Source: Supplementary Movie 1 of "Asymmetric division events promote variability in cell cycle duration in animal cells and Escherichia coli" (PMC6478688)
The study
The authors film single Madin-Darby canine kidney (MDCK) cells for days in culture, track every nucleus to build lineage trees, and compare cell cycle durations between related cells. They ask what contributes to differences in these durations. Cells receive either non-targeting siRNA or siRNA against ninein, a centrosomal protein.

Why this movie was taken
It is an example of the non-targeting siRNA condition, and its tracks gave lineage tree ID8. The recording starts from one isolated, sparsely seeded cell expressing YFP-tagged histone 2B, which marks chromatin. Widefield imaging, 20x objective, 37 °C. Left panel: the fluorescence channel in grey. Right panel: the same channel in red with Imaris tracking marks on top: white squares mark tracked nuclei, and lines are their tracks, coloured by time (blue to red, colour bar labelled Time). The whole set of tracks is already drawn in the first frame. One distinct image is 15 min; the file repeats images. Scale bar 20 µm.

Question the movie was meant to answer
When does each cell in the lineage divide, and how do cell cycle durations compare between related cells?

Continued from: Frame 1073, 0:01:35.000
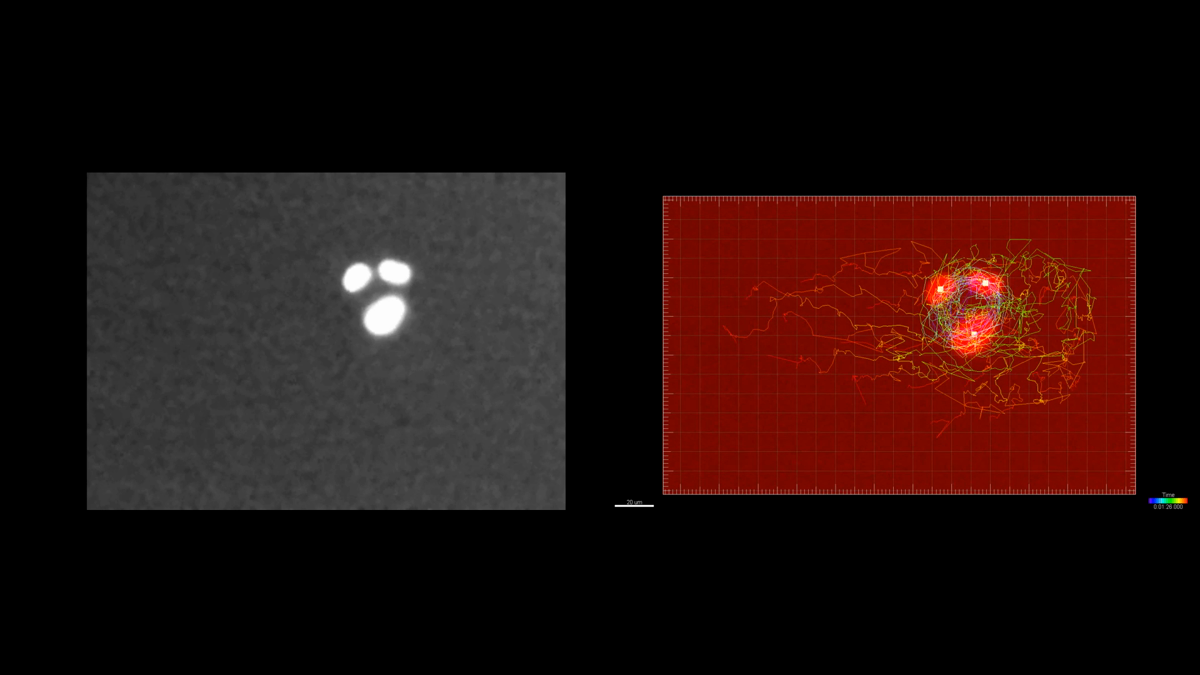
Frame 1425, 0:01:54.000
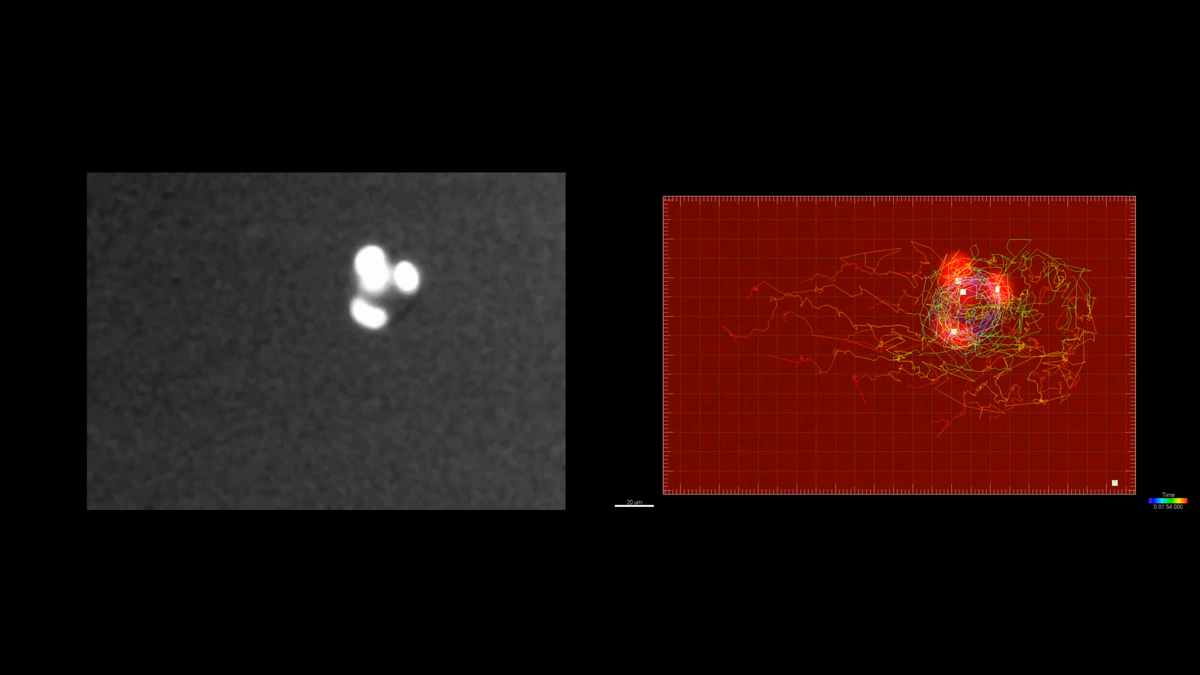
The second sister has now divided too, so all four granddaughters of the founder are in generation two. Her broad nucleus shrinks to a compact oblong mass at clock 1:27, probably condensed chromatin, and two small nuclei replace it at 1:28, making four in total. If one clock second is one image, her cycle lasted about 18.25 h, 3 h longer than her sister's. That is the lineage's first measurable sister difference, whose cause it cannot reveal.

The four cells stay clustered, then rearrange: one nucleus moves to the centre while three surround it. The central signal is blurred, so its nucleus probably sits at a different height, perhaps because crowding makes that cell taller or displaces it vertically. It is probably one of the later-born pair, although the nuclei merge as it moves inward. The outer three keep turning counterclockwise, slowly midway and faster toward the end. Merging signals by the end fit apposition or overlap, not cell loss. No granddaughter has divided.

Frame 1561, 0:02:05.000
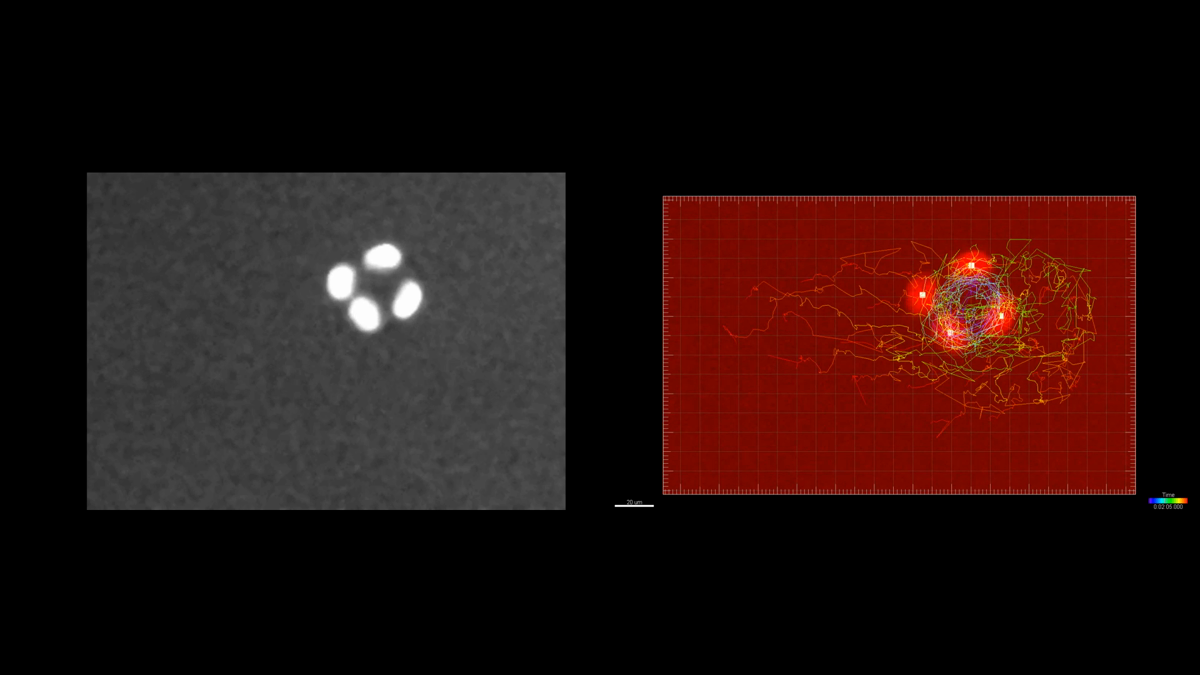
The four granddaughters remain in interphase, but they reorganise from one cell surrounded by three into an open four-cell ring. The outer three first continue counterclockwise by roughly 50–95°; midway they stall, then turn back clockwise by about 40–95°. During this reversal the central nucleus moves outward between two neighbours and takes a place at the edge.

Its signal sharpens as it separates, supporting the earlier idea that it sat at a different height. That cell has probably regained room to spread on the substrate, relieving crowding and shifting the balance of crawling forces, though whether its insertion helped cause the reversal is a guess. The unlabelled cell bodies presumably still touch across the nucleus-free middle.

All four nuclei are again distinct, confirming that the earlier merging was not cell loss. None forms a plate or divides. If one clock second is one image, the earlier-born pair is about 12 h into its cycle and the later-born pair about 8.5–10 h.

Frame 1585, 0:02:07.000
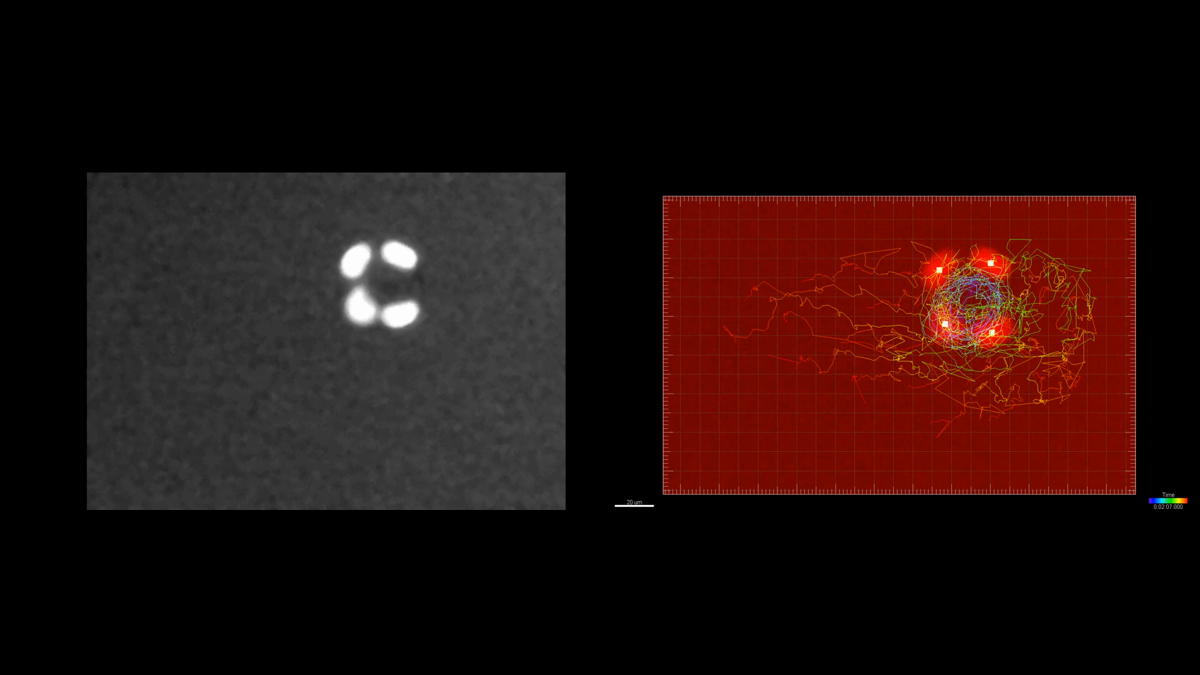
The four granddaughters now turn clockwise as one ring, continuing the recent reversal. Every nucleus can be followed and moves the same way, by about 20–35°, at a similar pace throughout, so the cells are coordinated rather than just exchanging places. Each cell's crawling front probably now points past its clockwise neighbour, with E-cadherin contacts keeping the unlabelled bodies together.

The ring is not rigid: two adjacent nuclei spread from about 30 to 36 µm apart, opening it into a C, while the pairs flanking that gap move slightly closer. Those two cell bodies have probably stretched, though a weakening contact cannot be excluded. One nucleus takes on a comma shape, tapering toward its neighbour and indented on the side facing the middle. This suggests local squeezing or traction; it forms no metaphase plate.

All four cells remain in interphase. If one clock second is one image, the cycles stand at about 12.5–13 h for the earlier-born pair and 9–10 h for the later-born.

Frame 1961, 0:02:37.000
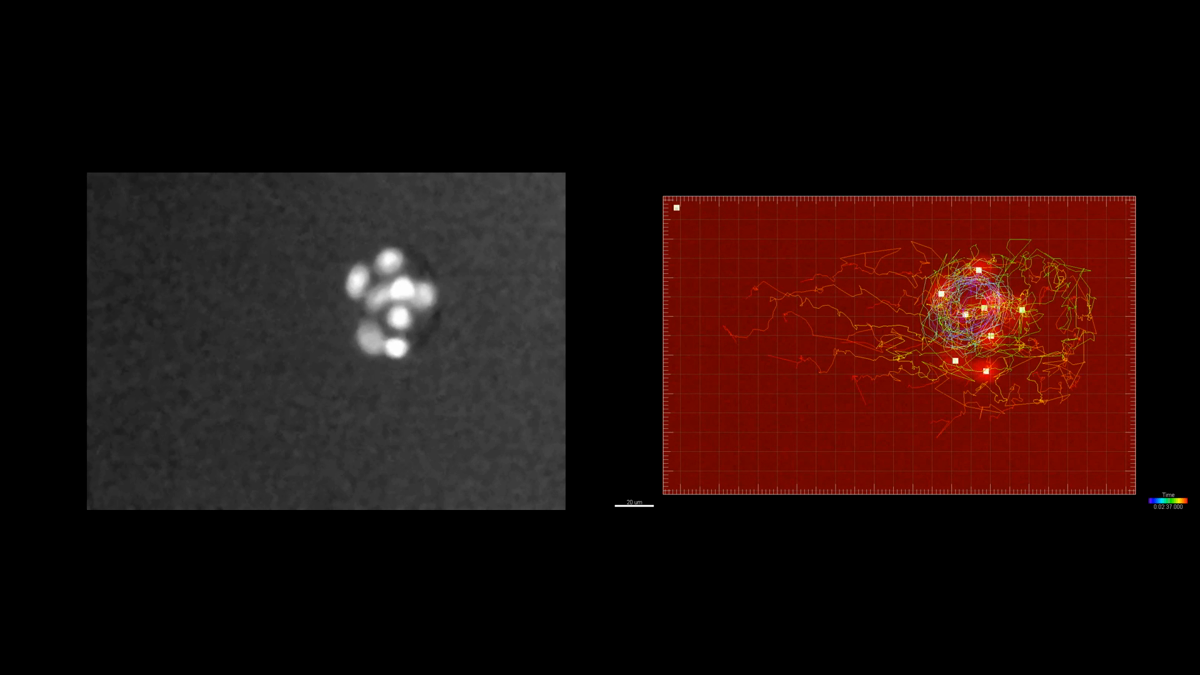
All four granddaughters have divided, so the clone now has eight cells in generation three. Divisions come at clock 2:10, 2:17, 2:23 and 2:24. Followed through the ring, the first to divide is one of the earlier-born pair, and the third is one of the later-born pair. The second and fourth are probably their respective sisters, although one cell's identity was lost when the four crowded together.

If so, and one clock second is one image, cycles lasted about 13.5 and 15.25 h in the earlier-born pair and 13.75 and 14 h in the later-born pair. The later-born cells thus cycle much faster than their 18.25 h mother, while the earlier-born ones roughly match hers at 15.25 h. Their mothers' 3 h gap would then mainly delay one branch's births, without an obvious cousin difference in cycle length. Better contact or recovery from sparse seeding might explain the shortening.

The ring keeps turning clockwise by about 130° while cells divide, so rotation survives these mitoses. After the last division the smaller nuclei overlap, some blurred, so cells are probably crowding and lying at different heights, and a shared rotation can no longer be followed. The clone widens only slightly as it doubles.

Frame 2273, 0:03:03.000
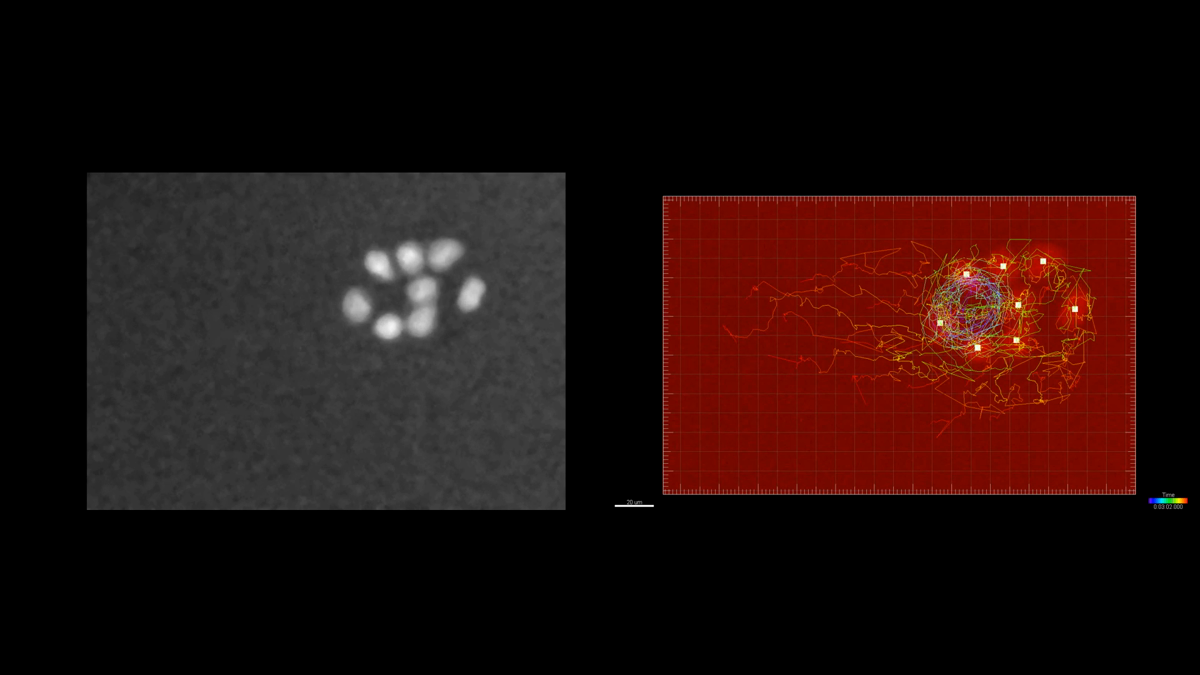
The eight cells relieve their crowding by spreading the clone out, and none divides. The clone widens from about 56 to 87 µm along one axis but barely changes along the other, and the overlapped or blurred nuclei become eight distinct ones, mostly in similar focus. This supports the earlier idea that they lay at different heights. The compact, very bright nuclei also broaden and dim. Their cells are probably spreading and flattening them, with late post-mitotic decondensation perhaps contributing.

Rotation becomes readable again. All nuclei shift clockwise by roughly 25–50° in the later half, with no common turn before that, so collective turning survives doubling to eight cells. One inner cell moves out to the edge between neighbours, leaving a nucleus-free middle, much as the four-cell ring opened earlier. Crawling edge cells probably pull the clone open while unlabelled contacts hold it together.

If one clock second is one image, the earliest-born cells are about 13 h into their cycles and the latest about 9.5 h. The oldest have therefore nearly reached the range their mothers took to divide.

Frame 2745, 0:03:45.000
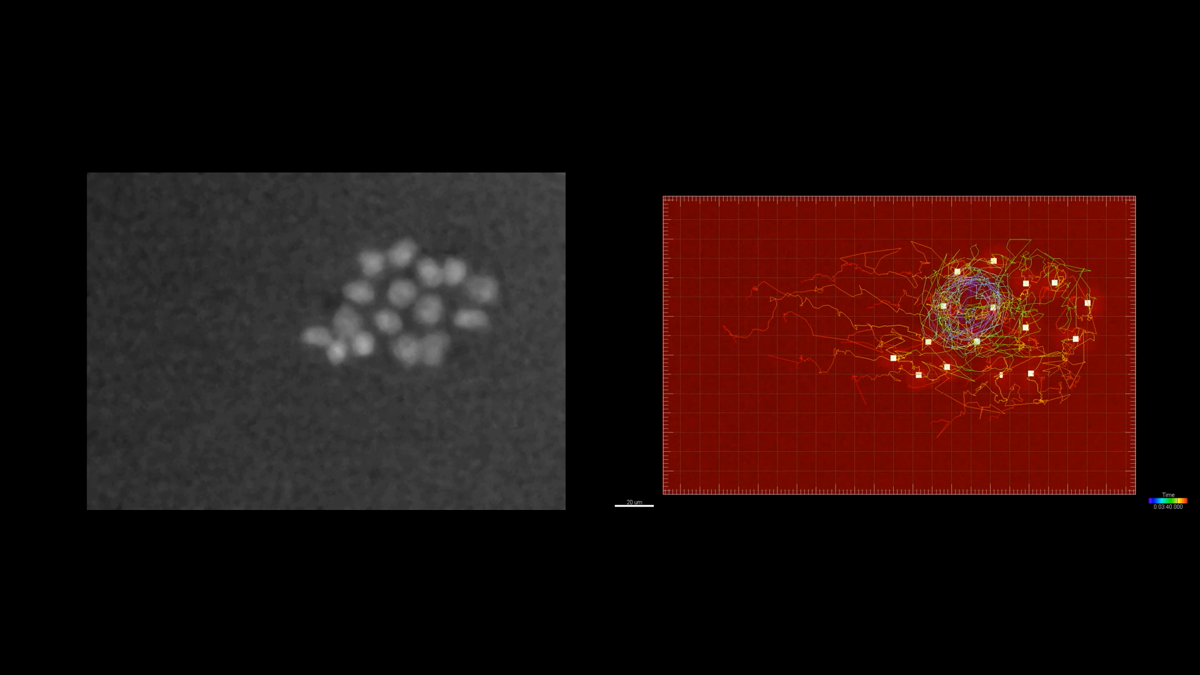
All eight generation-three cells have divided, giving sixteen cells in generation four. The first divides in the clone's middle at clock 3:07; two follow at 3:13, then single divisions at 3:21, 3:22, 3:25, 3:26 and 3:32. One metaphase plate at the margin is the same cell throughout: it aligns by 3:14 and separates only at 3:22, about 2 h later, while most other plates last 15–30 min. Slow chromosome attachment is a likely reason, but the spindle is unlabelled.

If one clock second is one image, mitoses span 6.25 h, wider than the births (3.5 h), so cycle lengths now differ among relatives. Followed nucleus by nucleus, though less surely where they overlapped, cycles range from about 12.25 to 18 h. One sister pair took 14.25 and 18 h, the slower being the cell with the lingering plate; another took 14 and 17 h. Sisters therefore differ about as much as cousins do.

The clone grows to roughly 120 by 80 µm, refilling its middle. After the last division, a few cells project from one edge, probably by outward crawling; shared rotation is no longer clear. Freely growing T84 epithelial colonies also stop rotating once they pass about 60 µm across (PMC9943890). Nuclei dim, consistent with decondensation and spreading, though bleaching or focus could contribute.

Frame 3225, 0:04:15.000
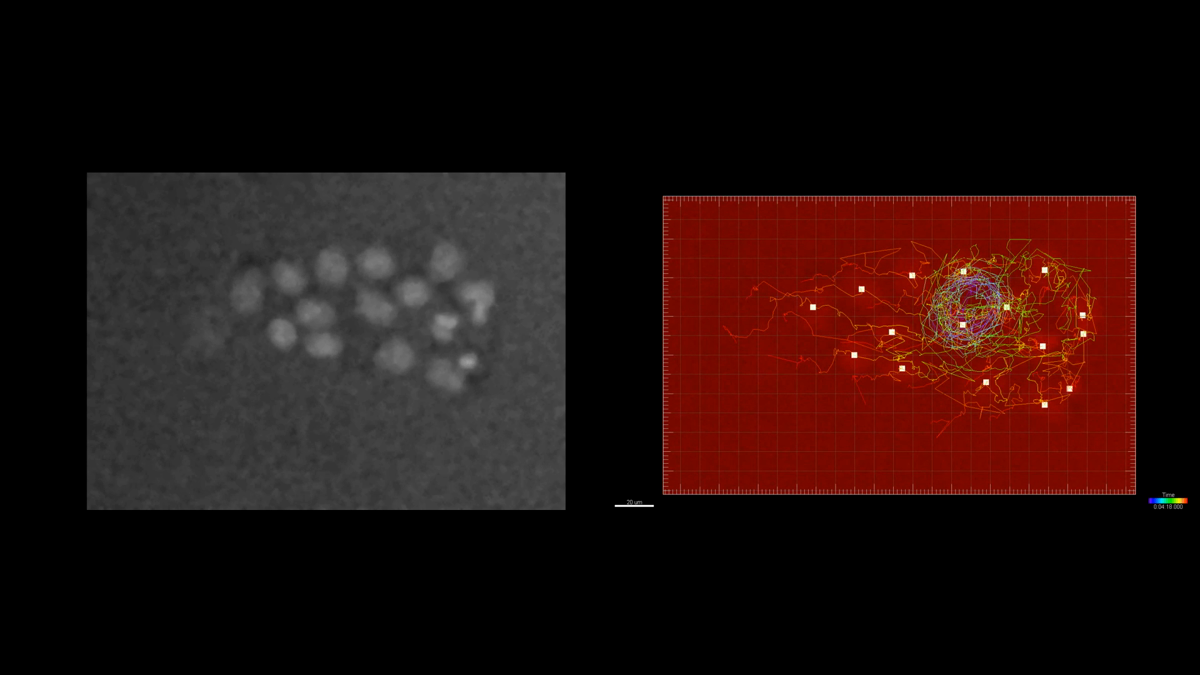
The clone probably loses one cell and then starts generation-four divisions. At clock 3:54 the leading nucleus shrinks and brightens in place; one image later it lies about 20 µm beyond the edge as a compact body, and sixteen nuclei become fifteen. The body carries about a whole nucleus's histone signal, so it is a complete nucleus, not a fragment. It fades at about 4:05, as a blurred, untracked haze appears beside it. Shrunken, overbright chromatin and sudden detachment fit apoptotic pyknosis better than mitosis, although a rounded cell that later respreads could look similar. The cell was born about 8 h earlier, probably to the mother whose metaphase lasted 2 h. In human RPE1 cells, prolonged mitosis can arrest the daughters through 53BP1, USP28 and p53 (PMC4946878), but one case cannot link the two here.

The remaining cells spread the clone from about 120 to 160 µm, almost entirely toward that edge, while the opposite edge holds. Edge cells probably crawl outward and draw followers along through unlabelled contacts. Nuclei broaden and separate, consistent with flattening as crowding eases.

At the trailing margin one cell condenses its chromatin at 4:15, forms a plate and divides at 4:18; a neighbour is in early mitosis. The first divider is only about 14.25 h old if one clock second is one image, while the oldest undivided cells have reached 17.75 h.

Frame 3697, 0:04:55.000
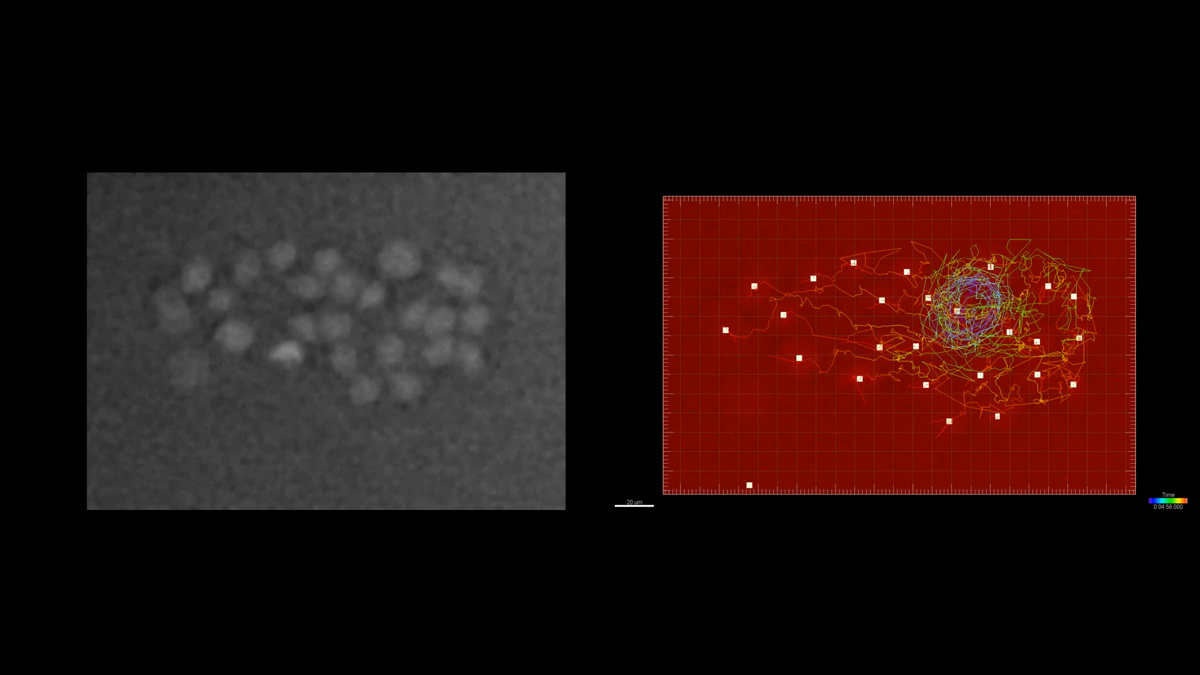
The clone is working through its generation-four mitoses, but the cells are now clearly out of step. The count of distinct nuclei rises from 16 to 20 by clock 4:24, then more slowly to 25. Most early divisions cluster at the trailing end, and several later metaphase plates appear farther forward, probably because relatives with similar timing remain neighbours. Position is not decisive: one large nucleus near the trailing end never divides. One central cell holds a bright plate from about 4:38 to 4:48, roughly 2.5 h, turning it repeatedly before separating. Its spindle probably keeps rotating while late chromosomes attach. A bright, crescent-shaped chromatin mass at the lower margin is probably another mitosis, not yet separated.

If one clock second is one image, tracked cycles here run from about 14.25 h to about 24 h, and the large undivided nucleus has exceeded 25 h. It is probably the sister of the cell with the lingering plate, and their mother's own cycle was the shortest of its generation, about 12.25 h. Cycle lengths therefore differ more widely than before, for unknown reasons.

The leading cells advance another 40–45 µm while the trailing edge holds, so the clone lengthens to about 190–200 µm. The untracked haze persists and shifts near the front, so a surviving, defocused nucleus remains possible and the earlier cell loss is less certain.

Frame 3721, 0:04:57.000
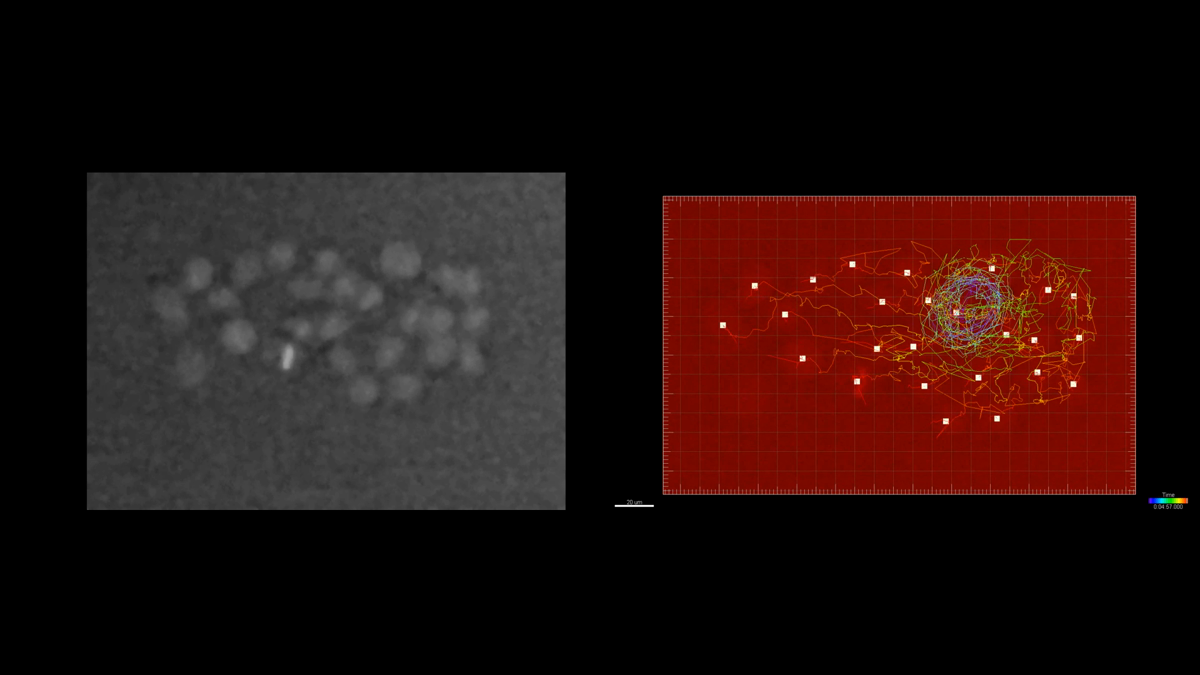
The crescent-shaped chromatin at the clone's lower margin has become a metaphase plate, confirming that this cell is in mitosis. Within one or two images, its broad mass tightens into a sharp, bright bar about 12 by 5 µm, seen edge-on and roughly perpendicular to the crescent's long axis. The crescent was probably prometaphase chromatin; kinetochore microtubules, unlabelled here, would have drawn the chromosomes to the spindle equator. Spindle rotation could also have contributed to the change in orientation. The implied spindle axis lies roughly along the clone's long axis, so the daughters would separate that way if it holds. Anaphase has not begun.

If this is a generation-four cell and one clock second is one image, its cycle already exceeds about 21 h, placing it among the slow dividers. No other cell clearly divides, the large nucleus near the trailing end stays in interphase, and neighbours shift only slightly, so this mitosis proceeds without a synchronous wave.

